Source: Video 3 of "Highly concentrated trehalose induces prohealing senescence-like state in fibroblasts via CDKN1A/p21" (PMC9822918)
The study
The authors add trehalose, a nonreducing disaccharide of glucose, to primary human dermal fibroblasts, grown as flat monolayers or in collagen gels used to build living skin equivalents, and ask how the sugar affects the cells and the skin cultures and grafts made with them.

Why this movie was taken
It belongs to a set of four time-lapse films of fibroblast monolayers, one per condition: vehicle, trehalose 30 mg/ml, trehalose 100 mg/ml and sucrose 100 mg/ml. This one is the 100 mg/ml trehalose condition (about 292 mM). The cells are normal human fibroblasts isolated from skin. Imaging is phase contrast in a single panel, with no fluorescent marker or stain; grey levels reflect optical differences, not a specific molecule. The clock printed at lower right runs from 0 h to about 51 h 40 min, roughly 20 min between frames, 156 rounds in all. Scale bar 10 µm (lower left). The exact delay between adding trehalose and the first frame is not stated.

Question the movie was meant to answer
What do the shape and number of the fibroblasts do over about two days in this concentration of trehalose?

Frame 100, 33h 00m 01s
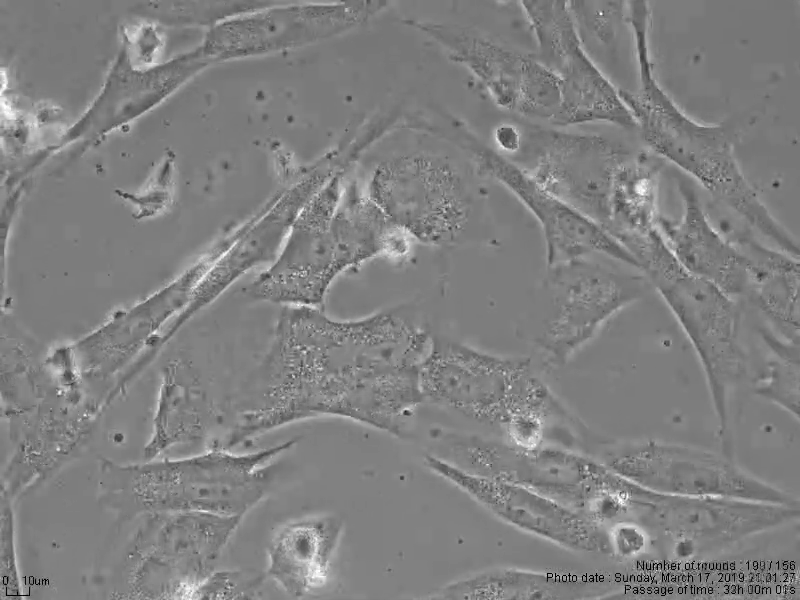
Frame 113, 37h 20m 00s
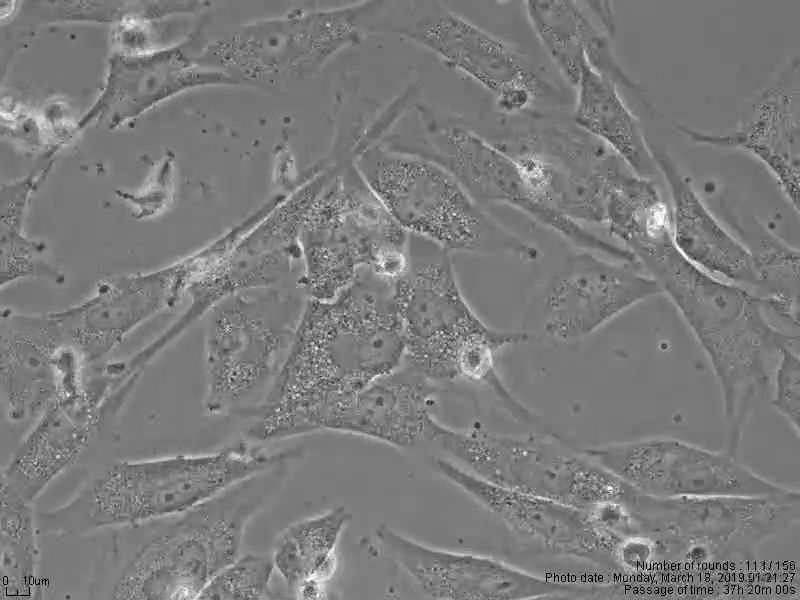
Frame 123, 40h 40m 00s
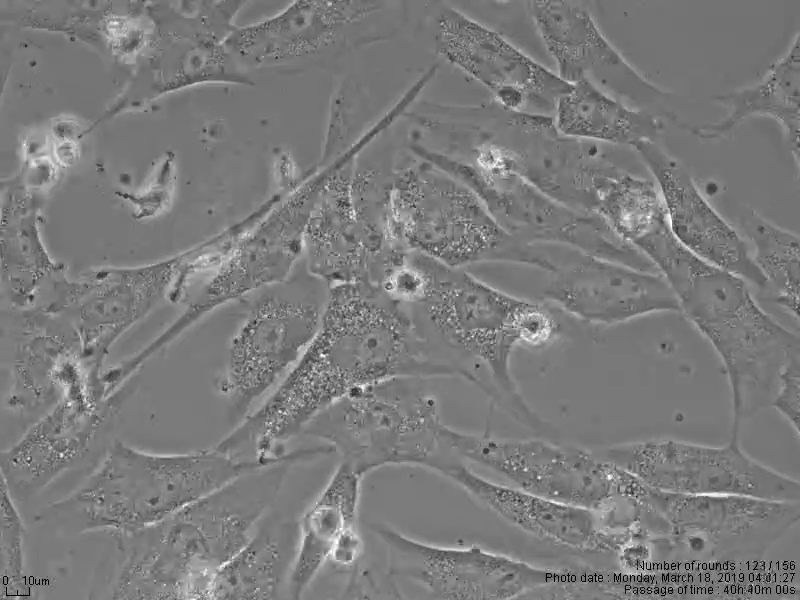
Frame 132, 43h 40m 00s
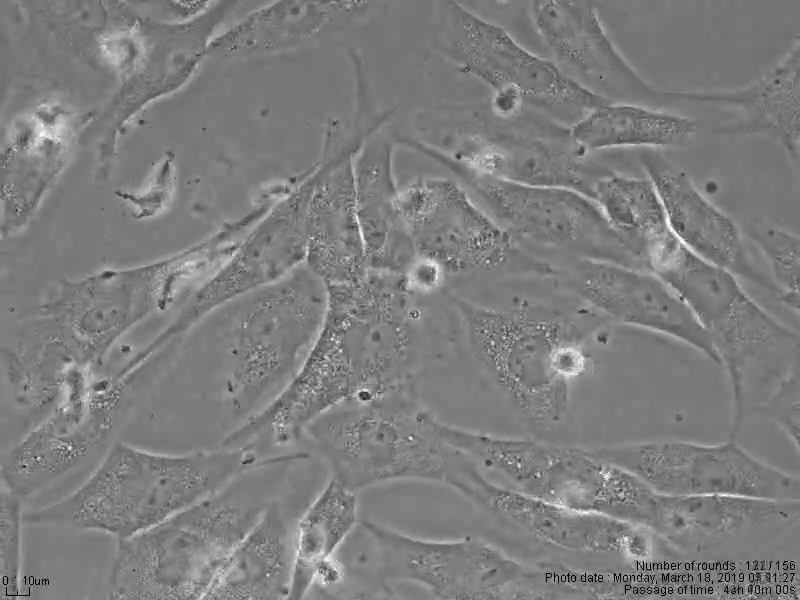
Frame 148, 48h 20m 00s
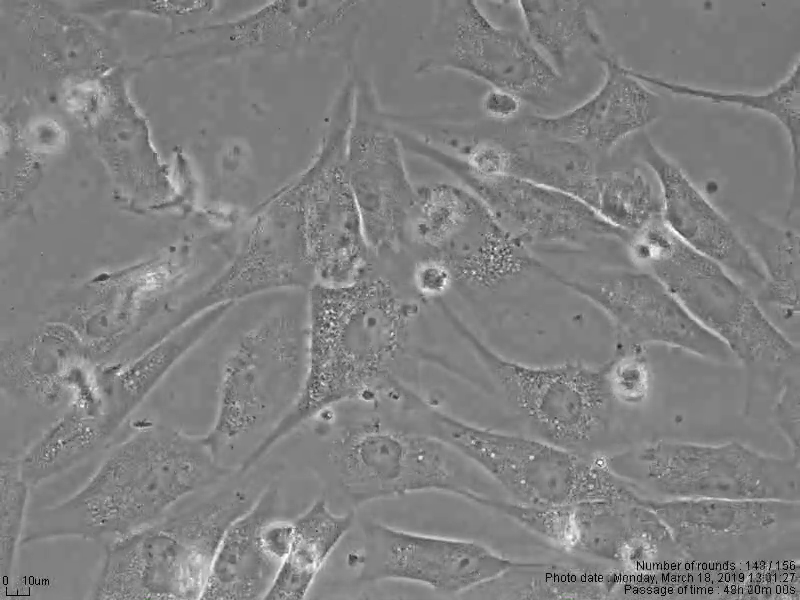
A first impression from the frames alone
Survivors settle into a broad, flat, granule-rich, motile but apparently non-dividing state. Seen: in the last third of the film many central cells are broad and polygonal, with distinct nuclei and coarse granules around them. They still crawl and exchange contacts. No clear rounded-then-paired division appears in about 52 h. Known: senescent or stress-arrested fibroblasts are often large, flat and rich in lysosomes. Inference: the sugar may push survivors into a senescence-like or reversible arrested state rather than simply injuring them. The equimolar sucrose cells do not survive to show it, so osmolarity alone is a weaker explanation for the state.

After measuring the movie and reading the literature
Sugar-treated skin cells spread without visible division
In one film of human skin fibroblasts in a very high dose of trehalose, the cells that stay attached spread out and no clear division is seen in two days, in line with the senescence-like arrest that the source paper already reports from other tests.

Limits come first. The film cannot show cell-cycle arrest, senescence or reversibility, and there is only one film at this dose. One part of the observation, a new richness in granules, came out against: bright puncta are 23.7 per 10,000 px early and 25.5 late, and granules are plain in the first frames of vehicle, low dose and this film. A few late cells do look coarser by eye.

What is seen: fibroblasts in 100 mg/ml trehalose pull back, some are lost, and the rest spread. Cover goes 0.85, 0.60, 0.81, while a rough nuclei count falls from about 35 to about 25. Spindles remain among the broad cells.

No clear division was found in this field: 0 in 156 of 156 frames viewed and 0 of 84 inspected detector candidates. The same search finds at least 4 divisions in vehicle and at least 2 in trehalose 30 mg/ml, so the method can see them. Five look-alikes ended as lasting round bodies or debris; the one at frame 77 is the least certain. Cells still move, but modestly: 4 of 6 could be followed and shifted 3 to 23 um in 19 h (corrected scale), with fixed debris at 0 px.

The best explanation is the senescence-like arrest, with support from the authors' sister cultures at 24 h: p21-positive cells about 84% against 30%, SA-betaGAL 87% against 14%, G2/M 49.3% against 4.4%. Some of their data are milder or mixed: PI flow gives 30% against 20%, AURKA is not lowered in flat culture, MYBL2 falls also at 30 mg/ml, and vehicle p21 rises by 48 h. Their 24 h picture shows wider, sparser, still largely spindle cells.

The first reader's sucrose argument is weak. Sucrose cells die (absorbance 1.0 against 1.75 and 2.5), which shows that the two sugars differ but does not remove osmotic stress as a trigger; high salt can flatten and enlarge sensitive cells. Space left by lost neighbours may also shape the survivors.

The claim is not new. The source paper states the shape, cites these videos for reduced growth and names the state in its title, and trehalose-linked G2/M increase was reported earlier in melanoma cells. What is left is small: an explicit look for divisions in this field, and the order retract, then spread.

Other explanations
1) Re-spreading into space left by lost neighbours, so shape follows low density. For: cover 0.85, 0.60, 0.81 with fewer nuclei; vehicle and trehalose 30 cells are also broad and granular at frame 1. Against: free space was not followed by visible division, and markers are positive in sister cultures. About 0.5 as contributor to shape, 0.1 as the whole explanation.
2) General osmotic stress as the trigger. For: early retraction in both 100 mg/ml sugars; high NaCl enlarges and flattens Ku86-deficient cells. The sucrose control does not exclude it. Against: equimolar sucrose kills, trehalose mostly does not, so the sugars differ. About 0.35 as main trigger; no test run.
3) Undegraded sugar filling lysosomes, giving coarse granules and SA-betaGAL signal. For: coarse granules late in a few cells. Against: no density rise; no lysosome marker. About 0.2 as contributor.
4) Slow cycling, or divisions missed in one field. For: about 25-35 cells, one field, most candidate tracks not opened one by one, one uncertain body at frame 77. Against: same sampling shows at least 4 and at least 2 divisions in the controls. About 0.15.

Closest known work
PMC9822918 (source, opened) is nearest: same film, same shape claim, same senescence-like reading with markers. Left as new: only an explicit mitosis look-through of this field and the retract-then-spread order. PMC3914279 (opened): trehalose at 5% or more slows melanoma cells with G2/M increase and apoptosis, and cites earlier fibroblast inhibition; different cells, no senescence in passages read. PMC4916512 (opened): 100 mM trehalose lowers keratinocyte colony formation and induces autophagy; sucrose and raffinose also induce autophagy, sorbitol does not; no senescence in passages read. PMC2783634 (opened): high NaCl makes Ku86-deficient cells large, flat and SA-betaGAL positive; other osmolyte, mutant cells, and the wild-type control cells did not do so. PMC3409679 and PMC11151095 (not opened, listings only): G2-arrested senescent fibroblasts; sucrose-swollen endolysosomes.

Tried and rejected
Blob detector too permissive (831 tracks). Ring detector gave 891 short tracks, so no division rate could be made; replaced by a frame-by-frame look-through. Five division look-alikes followed and rejected, one with some doubt. Granule density as evidence of lysosome build-up: did not rise, and depends on focus. Texture and blob counts across films: dominated by halos, overgrowth and debris, not used. First debris control failed; repeated on other debris, 0 px. No near-identical consecutive frames.

